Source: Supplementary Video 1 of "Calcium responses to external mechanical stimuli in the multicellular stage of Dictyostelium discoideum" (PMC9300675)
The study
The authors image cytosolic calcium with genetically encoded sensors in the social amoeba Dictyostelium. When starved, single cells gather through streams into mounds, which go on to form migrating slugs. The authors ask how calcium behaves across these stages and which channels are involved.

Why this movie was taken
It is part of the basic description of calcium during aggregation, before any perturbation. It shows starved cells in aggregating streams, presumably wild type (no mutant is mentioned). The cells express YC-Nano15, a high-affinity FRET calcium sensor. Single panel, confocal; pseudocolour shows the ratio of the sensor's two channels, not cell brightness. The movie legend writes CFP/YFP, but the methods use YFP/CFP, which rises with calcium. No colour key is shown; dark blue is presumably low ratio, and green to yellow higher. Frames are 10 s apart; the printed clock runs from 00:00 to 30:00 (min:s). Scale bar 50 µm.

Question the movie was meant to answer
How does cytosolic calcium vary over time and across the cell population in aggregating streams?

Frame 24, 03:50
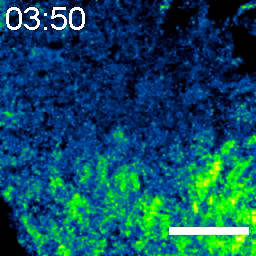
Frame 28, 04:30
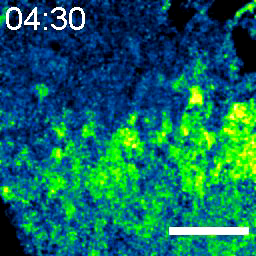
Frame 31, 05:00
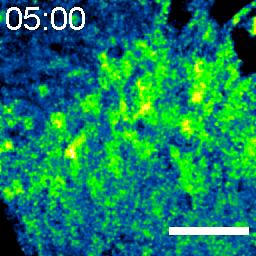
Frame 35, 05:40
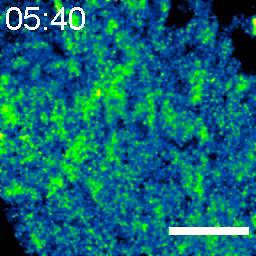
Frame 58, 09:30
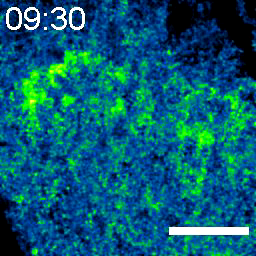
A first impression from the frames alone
Odd waves lose strength as they travel while even waves gain it, so the alternation may be reduced or reversed near the entry edge. Seen: odd waves form a dense, fairly uniform band at the entry edge (00:50, 08:30, 14:30, 20:30, 26:30), and several then thin out through the middle (01:40-02:30, 21:20-22:10, 27:20-28:10). Even waves start there as sparse clusters (11:00, 17:00, 23:00, 29:00) and build into the strongest bands further on (12:40-12:50, 18:40-18:50, 24:20-24:50). Which wave type is stronger thus depends on place. Inference: this resembles spatially discordant alternans in other excitable tissues, where one region alternates out of phase with another; I do not know of it described for Dictyostelium calcium. Alternatively, odd waves are driven by a strong outside cAMP pulse that decays, and even waves by local regenerative relay.

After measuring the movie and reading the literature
Alternate calcium waves grow unequal in height
In one movie of gathering slime-mould cells, calcium waves enter the view at nearly equal peak heights but alternate between brief and long-lasting; by mid-field the four long waves have grown 1.6-1.9 times in height above baseline and the four brief ones on average have not, while their differences in duration and speed shrink with distance.

Calcium waves sweep about every three minutes through this stream of gathering Dictyostelium cells. What would explain them was not tested: no cAMP was imaged, the source lies outside the view, nothing was perturbed, and no second stream with this sensor exists in the paper's movies. Everything below rests on eight complete waves in one movie.

The first reader proposed that odd waves fade and even waves grow, perhaps reversing the alternation at the entry edge. The growing inequality is real. From the edge to the middle, all four even waves gain height above baseline (1.56-1.90-fold), more than any of the four odd waves (0.84-1.33-fold; p=0.029, the minimum for four against four). The even/odd ratio rises from 1.30 to 2.13, and does so in 3 of 3 neighbour comparisons and with other colour conversions.

The reversal is not there. At the edge, even waves already exceed odd in 31 of 42 blocks, and peaks are about equal (26 of 42). Nor does the pattern continue: beyond the middle all eight waves weaken, and on the left flank the ratio falls again, 1.98 to 1.54. Only two of four odd waves lose amplitude by the middle.

The waves already differ on arrival. Four of four even waves last about twice as long as four of four odd waves (9.6-10.0 against 4.1-5.1 frames), and travel more slowly in the lower half (48-57 against 65-78 µm/min); this speed difference disappears later, and the duration ratio shrinks from 2.16 to 1.81. As even waves lag, arrival gaps swap order in 3 of 3 later pairs, but not in the pair including wave 3.

The best account is that two wave types are made upstream, and that unequal recovery helps enlarge their height difference. Before three of four odd waves cells had 66-92 s to recover, before even waves 116-142 s. Against this, wave 3 had the longest rest (about 164 s) yet stayed small and brief, and duration differences shrink rather than grow. Purely inherited pulse types, or tilted fronts, remain possible. Spatially discordant alternans is not supported.

None of four testable other movies repeats it; the loose mound is suggestive but within chance.

The paper's Fig. 1a plots alternating broad and narrow waves at one spot, uncommented, and Supplementary Fig. 1a a small kymograph. Nearest in Dictyostelium is a transcription factor answering about once per two 3-min cAMP cycles; graded alternation is known from heart. What may be new is such alternation in travelling Dictyostelium calcium waves, as far as my open-access search reaches.

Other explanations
1. Purely inherited: an upstream centre (for example a meandering spiral or coupled pacemakers) emits two pulse types, and different pulses evolve differently as they converge to a common speed and duration. For: w3 keeps its type despite the longest rest; width and speed differences shrink. Against: amplitude ratio roughly doubles; but pulse evolution could do this without alternating recovery. 32%.
2. Optical, geometric or positional: thicker or out-of-focus tissue, or fronts tilted in z, near the entry edge compress amplitude of the slow waves there. For: baseline falls from about 80 to 45 along the path; one confocal plane; growth depends on flank. Against: a fixed gain or offset cannot alter the even/odd ratio at one place, and arrival intervals alternate too. Tilted fronts are not excluded. 12%.
3. Strong decaying outside cAMP pulse for odd, local relay for even (the reader's alternative). For: 3 of 4 odd waves rise faster at entry; raw peak falls in 4 of 4. Against: odd waves do not slow or lose synchrony (block jitter 0.46-0.65 v 0.98-1.15 frames, lower half, w2-w9). No cAMP sensor. 8%.
4. Clipping, colour inversion, repeated frames: rejected.
5. Two sources from different directions: lower-half directions agree within about 12 degrees from w3 on; w1 and w2 differ (-31, -12 degrees), so w2 is less secure.

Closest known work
Nearest in Dictyostelium: PMC11829771 (passages opened): with 3-min light-driven cAMP cycles, GtaC nuclear shuttling responds weakly about once every two cycles. Same: every-second-cycle behaviour at a period near the roughly 3 min here. Differs: transcription factor, imposed stimulus, no travelling wave. What is left as new: alternating duration, speed and amplitude of travelling calcium waves, with amplitude alternation growing over distance.
PMC10027319 (passages opened): cAMP waves slow as period shortens because cells have less time to reset. Same: recovery-dependent speed. Differs: gradual developmental change, constant pulse profile; no alternation in the passages read.
PMC5655020 (passages opened): discordant alternans with nodal lines in rabbit heart calcium. Differs: true phase reversal, not found here.
PMC3390356 (passages opened): long-short pacing changes concordant/discordant alternans along cardiac cable and tissue. Same: uneven input intervals with place-dependent alternation. Differs: paced heart cells.
PMC6478855, PMC6345914 (passages opened): cAMP oscillations in Dictyostelium streams and mounds; no alternation found in those passages.
PMC9300675: the source, see above.

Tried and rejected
Amplitude node or reversal at the edge: not present. Steady growth over the whole field: rejected, all 8 waves weaken after the middle. Growing difference in all features: rejected, width and speed differences shrink. Sparse v dense at entry: overlapping at passage. Different directions: rejected from w3 on. Recovery as sole cause: contradicted by w3. Onset thresholds of 20-75%: lower-field speed alternation persists in sign in nearly all cases, but edge recovery order does not hold. Movie 5 stem kymograph covered only y 100-178 because of the mask, and the entry recovery summary failed on missing values in a check.

